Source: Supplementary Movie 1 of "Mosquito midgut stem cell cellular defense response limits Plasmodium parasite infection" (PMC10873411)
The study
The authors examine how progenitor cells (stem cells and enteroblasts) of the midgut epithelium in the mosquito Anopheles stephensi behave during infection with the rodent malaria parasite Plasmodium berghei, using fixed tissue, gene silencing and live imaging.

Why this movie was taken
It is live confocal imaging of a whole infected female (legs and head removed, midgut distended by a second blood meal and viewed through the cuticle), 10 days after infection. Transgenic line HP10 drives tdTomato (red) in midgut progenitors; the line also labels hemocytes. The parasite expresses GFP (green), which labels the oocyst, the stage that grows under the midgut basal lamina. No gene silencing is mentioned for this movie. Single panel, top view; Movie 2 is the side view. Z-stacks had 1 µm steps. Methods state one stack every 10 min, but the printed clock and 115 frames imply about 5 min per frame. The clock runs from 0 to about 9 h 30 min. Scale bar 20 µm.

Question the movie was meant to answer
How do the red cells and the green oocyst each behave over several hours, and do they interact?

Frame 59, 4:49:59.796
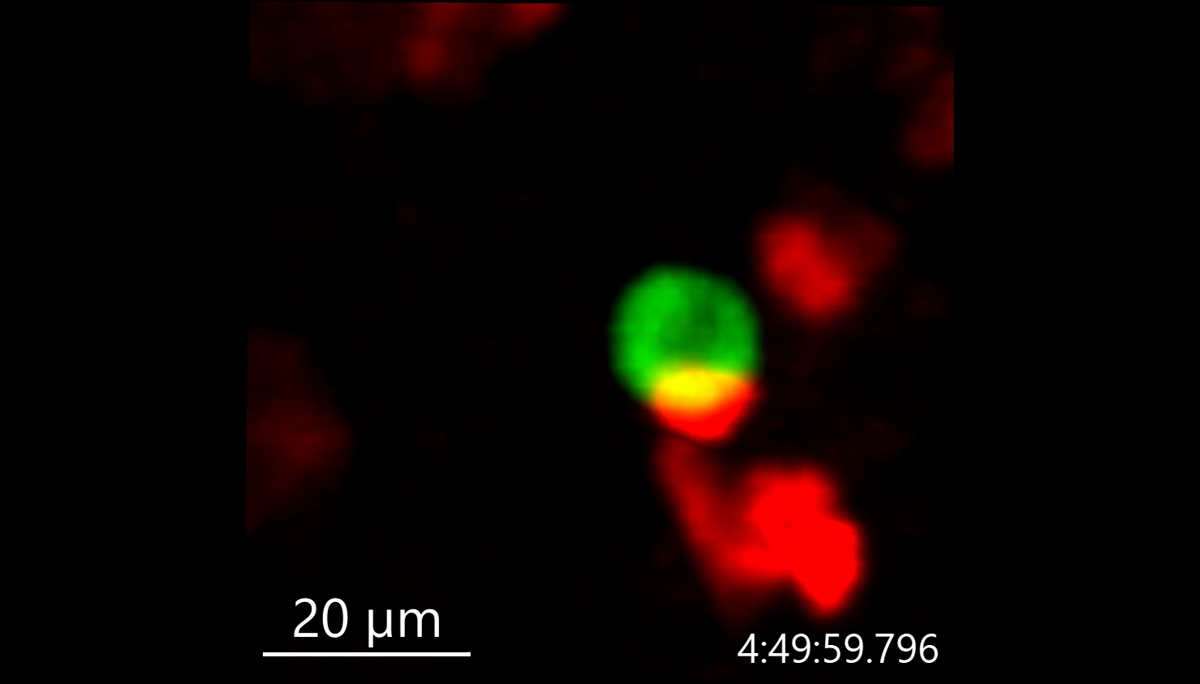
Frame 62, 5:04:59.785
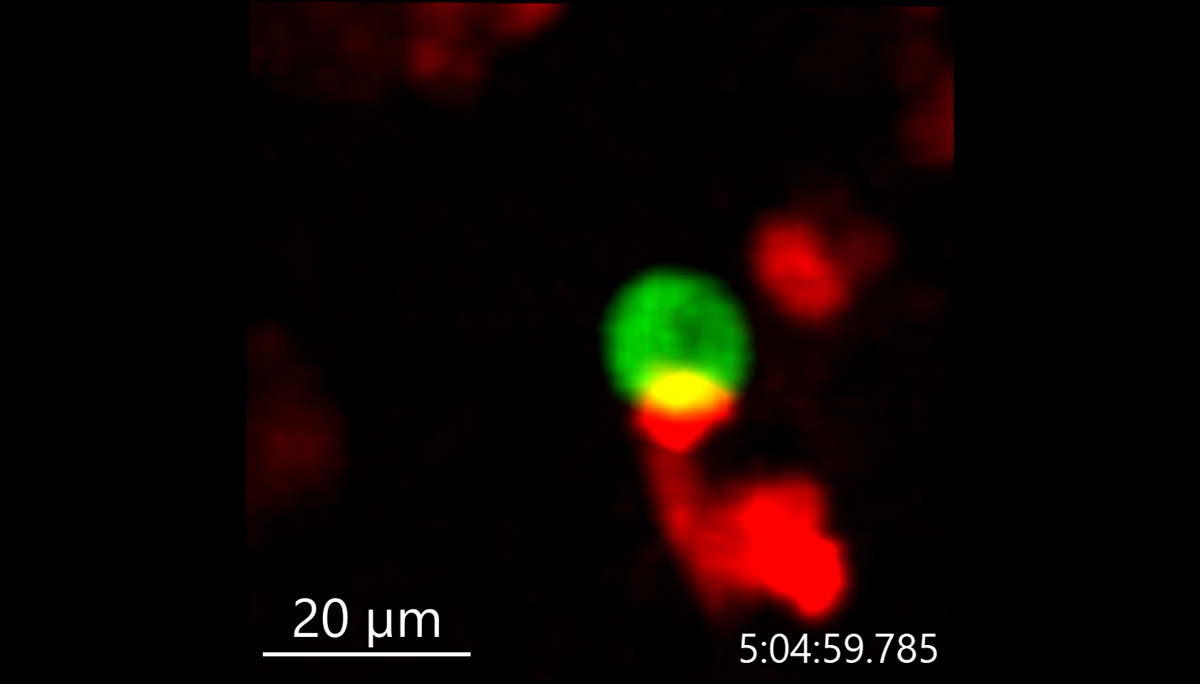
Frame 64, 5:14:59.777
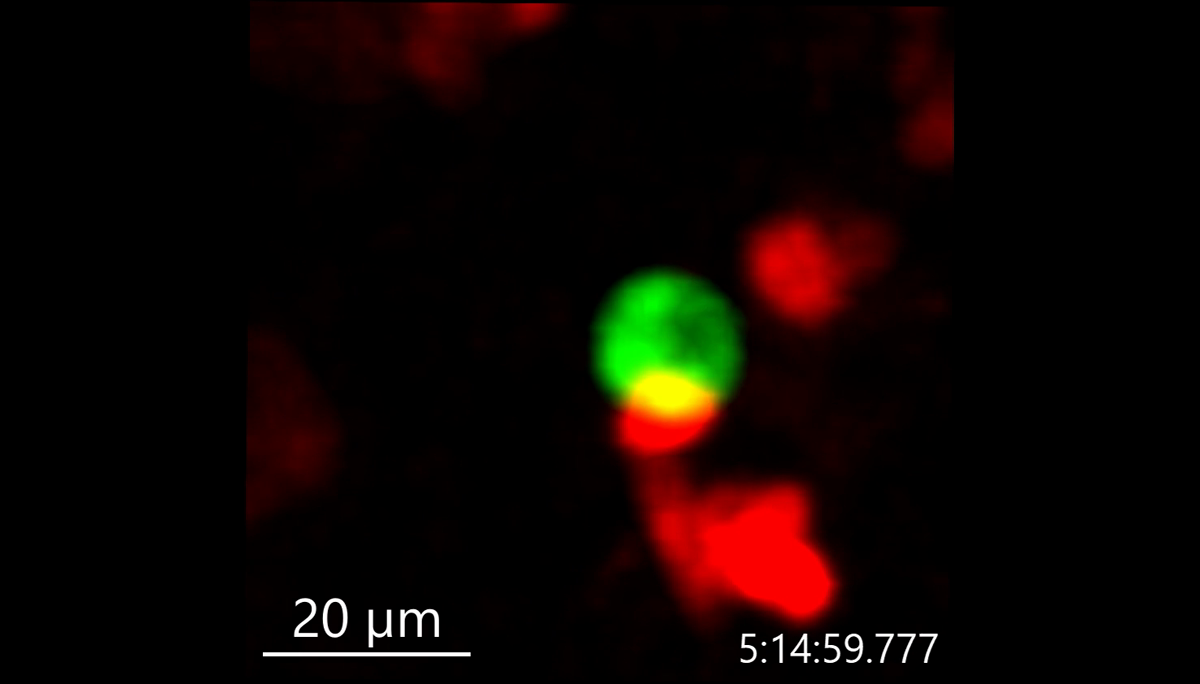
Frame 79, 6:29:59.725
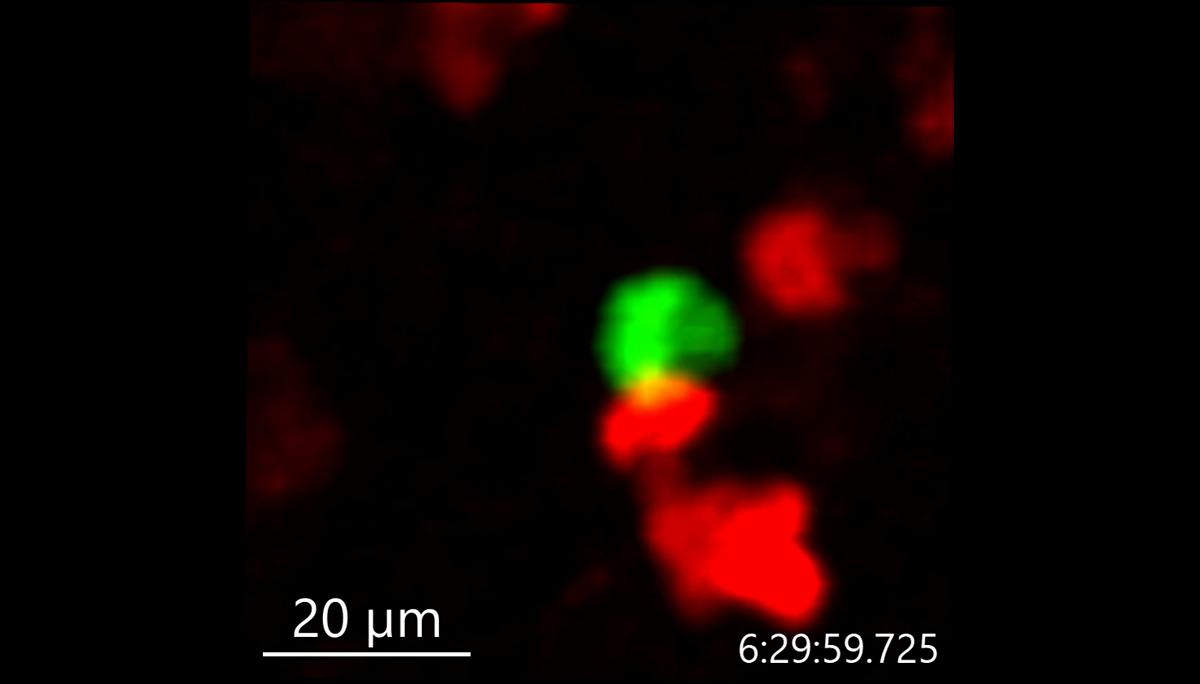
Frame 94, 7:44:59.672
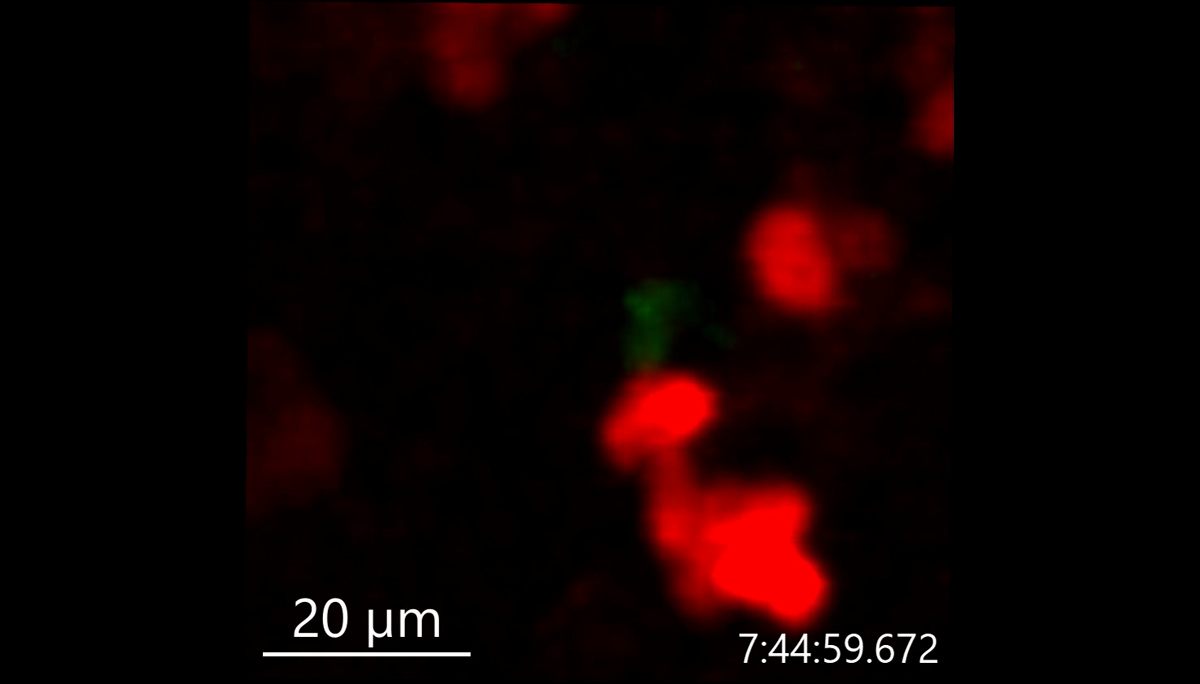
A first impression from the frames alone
The oocyst loses GFP from one face within about five minutes, after six intact hours. Frames: the oocyst is round until 6:15. By the notes' measurements, at 6:20 about a fifth of its total GFP is gone, with the signal nearly halved on the side next to the compact cell. By 6:30 the profile has a straight cut there, while the cell's inner edge has barely moved. Inference: local breach of the oocyst wall and plasma membrane fits better than gradual uptake. The cell may have caused it, or may be sitting at a spot that was already weak. Bleaching or refocusing should not remove only one side.

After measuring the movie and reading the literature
Malaria oocyst suddenly loses signal on one side
Inside a living mosquito, a malaria oocyst that had kept its round outline for six hours lost most of the green signal along the edge next to a mosquito cell within one five-minute frame and then faded over about an hour and a half, but whether that cell caused the break is not shown.

The loss is real, but its cause is not shown. A Plasmodium berghei oocyst, about 15 um across at day 10, keeps a round outline for six hours beside a bright tdTomato cell. Between frames 76 and 77 its green total falls by 20%, or 15% against the preceding five-frame mean, which allows for a one-frame brightening. The loss is one-sided: the worst rim sector drops to 0.17 of its value in one frame, against a lowest of 0.58 in frames 5-75. The far rim and core are unchanged at first. The remainder fades with a half-life of about 24 minutes, and the red cell neither advances nor enlarges.

Movie 2 shows the same oocyst from the side losing signal in the same frame, while its neighbour changes by 2%. This argues against bleaching, drift and refocusing, although the raw stack is not available.

Abrupt, regional loss occurs in 3 of 3 failing oocysts, probably from two females. The second oocyst in Movie 2 loses a third of its signal over frames 98-102. The 14-day oocyst of Movies 3 and 4 loses both shoulders over frames 56-61 while two neighbours stay steady.

Red contact matches the site in only 2 of 3. In Movie 1 loss and contact agree within 12 degrees, about a 7% coincidence for one case, and the 14-day loss lies at two red-contacted shoulders. The second oocyst has no strong red at its outline; its first loss points about 63 degrees from a dim spot, and no lost pixel is under red. Two 14-day neighbours with red at their outlines survive, one with as much as the oocyst that dies. These are projections, and unlabelled cells are invisible. The second blood meal, 18-20 hours earlier, coincides with basal-lamina damage reported in another mosquito species, so a humoral or preparation cause stays open.

I therefore hold local failure of the boundary at 0.7 and causation by the red cell, in the Movie 1 oocyst, at 0.35. A simple hole in one mixed cytoplasm fits poorly, because a steep difference persists for many minutes. A divided or gelled cytoplasm, or GFP darkened in place, is inference; no released green was seen.

The source paper already states that contacting progenitors compromise oocyst integrity and release GFP, and its Fig. 4A shows both the notched oocyst and the collapsed second one. Supplementary Fig. 8 shows only fixed fragments. What I did not find there, or in a short literature search, is the one-frame onset, the polarity, the lasting gradient, or the second oocyst failing without strong contact. This adds timing and a caution to a published claim.

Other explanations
(1) Failure from the preparation or from humoral attack after the second blood meal, with the red cell only present (0.4 as the cause). FOR: imaging 18-20 h after that meal, near the ~18 h peak of basal-lamina damage reported with TEP1 binding to P. berghei oocysts in An. gambiae; an oocyst fails without strong contact, contacted neighbours survive. AGAINST: the TEP1 effect was on immature oocysts after a day-4 meal; other oocysts in the same field survive; alignment in 2 of 3. 
(2) Gradual uptake by the red cell (0.05). AGAINST: one-frame onset, red edge and area fixed. 
(3) Bleaching, refocus or displacement in z (0.04). AGAINST: side view loses the same signal, neighbour steady, centroid nearly fixed. Raw stack not available. 
(4) GFP darkened in place by pH or denaturation (0.15). FOR: no halo, and no red cell fills the notch. Not excluded. 
(5) Occlusion by red rendering (0.03). AGAINST: red unchanged; 55% of strong loss lies outside red. 
(6) Normal sporozoite egress (0.02). It uses a local capsule opening in mature oocysts; this one is about 15 um at day 10 and fades as a whole. 
Rival 1 concerns cause and can be true together with local failure; 2-6 compete with it.

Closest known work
Nearest: PMC10873411 (source, opened in passages): the same oocyst; already claims contact, loss of integrity and GFP release. Left as new: onset within one frame, the polarity, the lasting gradient, and a second oocyst failing without strong red contact. PMC10721906 (opened, passages): local capsule breakdown at sporozoite exit; similar local opening, but parasite-driven, mature and in stills. PMC8546690 (opened, passages): a second meal damages the basal lamina and lowers P. berghei immature oocyst numbers with TEP1 binding; counts, An. gambiae, no live lysis. PMC5262382 (abstract only): imaged sporozoite release preceded by motility. PMC5540282 (abstract only): TEP1-independent late-phase oocyst loss.

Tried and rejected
Bleaching and refocus: rejected. Engulfment as first step: rejected by the fixed red edge. Visible green leak: looked for, not found. Contact as a sufficient cause: not supported. In Movie 4 the dying oocyst had red on 0.10-0.26 of its outline before frame 57; the left neighbour had 0.17-0.30 over the movie and survives, though dimmer late (5777 to 4205); the right neighbour had 0.00-0.16 and survives (projection, so overlap is not proof of touch). Contact as necessary: not supported by the second oocyst in Movie 2 (outline red 0.00-0.02 at threshold 110). My first report said that oocyst had a small red spot at its corner; the spot is dim (above 60 only) and about 63 deg from the first loss. Frame 76 brightening (+20% side view, neighbour +2%) is one saturated frame and not used. The diffuse 29->30 dimming in Movie 4 (3706->2987) has no shape change and is not counted. The slow fall and rise of brightness before rupture is put down to depth. Red-area values at frames 72 and 81 merged two cells and were dropped.

